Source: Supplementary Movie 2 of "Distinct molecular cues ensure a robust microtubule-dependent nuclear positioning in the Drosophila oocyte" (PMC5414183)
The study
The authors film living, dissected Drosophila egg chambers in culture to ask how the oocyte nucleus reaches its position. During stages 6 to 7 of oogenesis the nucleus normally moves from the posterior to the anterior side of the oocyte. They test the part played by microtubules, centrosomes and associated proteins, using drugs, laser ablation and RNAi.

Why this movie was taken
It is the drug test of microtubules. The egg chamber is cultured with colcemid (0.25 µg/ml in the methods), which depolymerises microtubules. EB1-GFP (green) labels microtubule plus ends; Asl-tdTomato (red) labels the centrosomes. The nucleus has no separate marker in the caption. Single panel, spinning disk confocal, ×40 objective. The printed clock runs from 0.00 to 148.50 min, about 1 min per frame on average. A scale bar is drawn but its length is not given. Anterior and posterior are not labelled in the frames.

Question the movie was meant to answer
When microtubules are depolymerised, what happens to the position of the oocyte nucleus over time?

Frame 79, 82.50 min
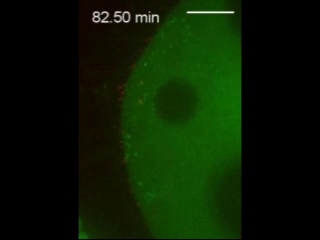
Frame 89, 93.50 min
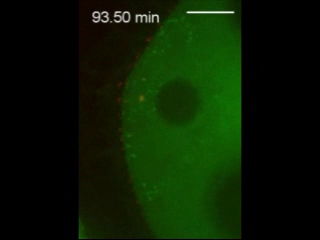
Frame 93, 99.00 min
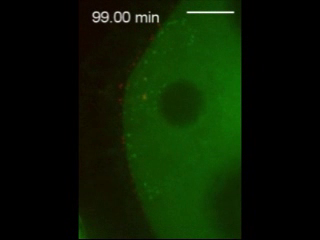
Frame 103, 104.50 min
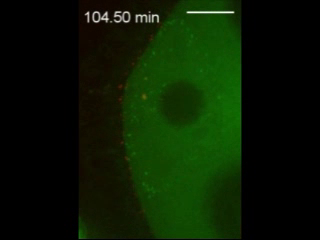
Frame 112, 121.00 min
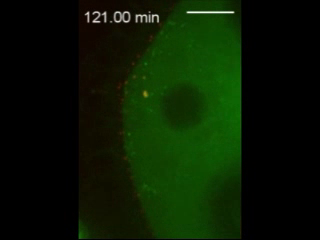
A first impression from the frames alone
Three oocyte landmarks in a row draw together by a similar proportion while follicle-cell landmarks keep their spacing. Seen: from about 77 min the persistent EB1 punctum, the weaker Asl spot and the main centrosomal focus lie in a rough row. Both intervals shrink by about a quarter by 132 min and then hold steady to the end. Over the part where follicle-cell Asl spots can be matched (about 93.5 to 148.5 min), their spacing just outside the membrane changes little by eye. Simple tilt should shorten both sets. Inference: the posterior cortex or the cytoplasm next to it may contract or relax as a sheet that carries both centrosomes and EB1 sites, so the centrosomes' late wandering would be transport by the cortex or cytoplasm, not motor-driven. The notes describe shared movement but not this proportional shortening.

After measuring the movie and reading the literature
Centrosome spots drift, but oocyte edge barely shrinks
In the one drug-treated fly egg cell filmed, two gaps between three spots shrank by about a fifth to a third, but at different times, while none of ten gaps between other fixed markers shrank by even a tenth, so this looks like spots drifting separately and not the cell's edge contracting.

The reader proposed that three oocyte landmarks draw together in proportion because the posterior cortex contracts as a sheet. In the one oocyte filmed, the shortening is in the pixels, but sheet contraction is not supported. Three deciding tests could not be run: 3D positions, a second colcemid oocyte, and an actin or myosin label.

The file has 28 true time points. An EB1 punctum, a weak Asl spot and the main centrosomal focus lie in a row. From 77 to 132 min the upper gap falls 19% and the lower 31%; with block means both fall 21%. This exceeds the scatter of about 1 px, but equality depends on the baseline.

The time courses differ. The upper gap falls in one step between 99 and 104.5 min and is then flat; the lower falls gradually. The step follows time points where the EB1 punctum was lost or dim, so focus or identity may contribute.

A sheet should bring cortical landmarks together by a similar fraction. Of ten gaps among seven other EB1 pairings, not independent, 0 of 10 shorten by 10% or more, and two that flank the row's ends lengthen or hold. The gap from the main focus to EB1 spot E2 lengthens 13-30%, and membrane curvature is steady. Two of three follicle pairs hold their spacing.

Several measurements go against a perfectly still cortex. Four of the ten gaps shorten 2-9%, the largest (-8.5%) spanning the row. By block means E1 itself shifts about 4 px and explains more of the upper gap's loss than the weak spot does; two other EB1 spots also shift 4 px. The third follicle pair shortens 17%, though its identity is unsafe. One subcortical EB1 signal moves about 8 px the same way as the main focus while the latter moves 3 px, and perinuclear signal moves the other way, which fits local uneven flow.

None of five other movies tests it. The paper uses this movie for nuclear position; Supplementary Fig. 2 and Figs. 4 and 5 do not plot it. The nearest paper opened, PMC8791603, finds stationary cortical myosin foci; PMC4943857 explains cortical EB1 foci in colcemid.

What is seen is the main focus moving about 9 px and the weak spot 3-4 px relative to E2. What moves them is untested. Separate drift is the best reading (about 65%), local flow next (20%), tilt or focus 10%, sheet contraction 5%. Low interest.

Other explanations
1. Cortical sheet contraction carrying all landmarks by a similar fraction: about 5%. For: 2 of 2 row intervals shorten about 20%; E1-C2 -8.5%, E1-E2 -4.6% and P0-C2 -4% have the same sign. Against: 0 of 10 EB1 gaps reach -10%, M-E2 and P0-E1 lengthen, membrane curvature is steady, and the two intervals shorten at different times.
2. Local uneven flow or contraction of cytoplasm under the cortex: about 20%. For: D moves the same way as M, and the green block near (134,106) moves up 7 px. Against: D and M move by different amounts in the same period, perinuclear signal N moves 2-4 px the other way, and the nucleus moves away and slightly down.
3. Tilt or focus change as main cause: about 10%. For: the single-step E1 change with fading, more follicle spots and a smaller nuclear profile over time, and R1-R2 -17%. Against: E1-E5, R0-R1 and R0-R4 do not shorten and M-E2 lengthens. M and W separating in depth on their own cannot be tested in 2D.
4. Tracking or codec error: unlikely for M and W, plausible for part of the E1-W step (counted under 3).

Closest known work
Nearest opened: PMC8791603 (passages): cortical MyoII foci in the Drosophila oocyte pulse but stay stationary; the authors see no cortical contraction, though they cannot exclude one at some unseen time. Same: little lateral movement of posterior cortical landmarks. Differs: direct myosin label, no colcemid, no centrosomes.
PMC4943857 (passages): in colcemid, EB1-GFP and Tau-GFP collect in Patronin foci anchored to the cortex by Shot. Same: long-lived cortical EB1 foci in colcemid. Differs: no spacing over time, no Asl.
PMC5688094 (not opened; abstract opening): oocyte cytoplasm moves by diffusion and advection, with actin and microtubules both contributing.
PMC5414183 (source, passages): nuclear position in colcemid only.
Left as new: only the measured drift of two Asl spots past EB1 foci in 1 colcemid oocyte.

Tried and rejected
E1 at 88 min was a dim noise peak 6 px away and was set to missing. Block matching below M gave correlations of 0.54-0.68 in early steps, so the region near (131,118) was not used. E2-E3 and R1-R2 are reported but weak, because E3 is fused and R2 is in a chain of spots. R4 is missing at two time points. Frame 101 was dropped as a repeat of the 104.5 min image. Earlier wording that cortical spacing is fixed within 2 px was withdrawn: shifts of up to about 4 px occur. Physical units were not used because the bar length is not stated.

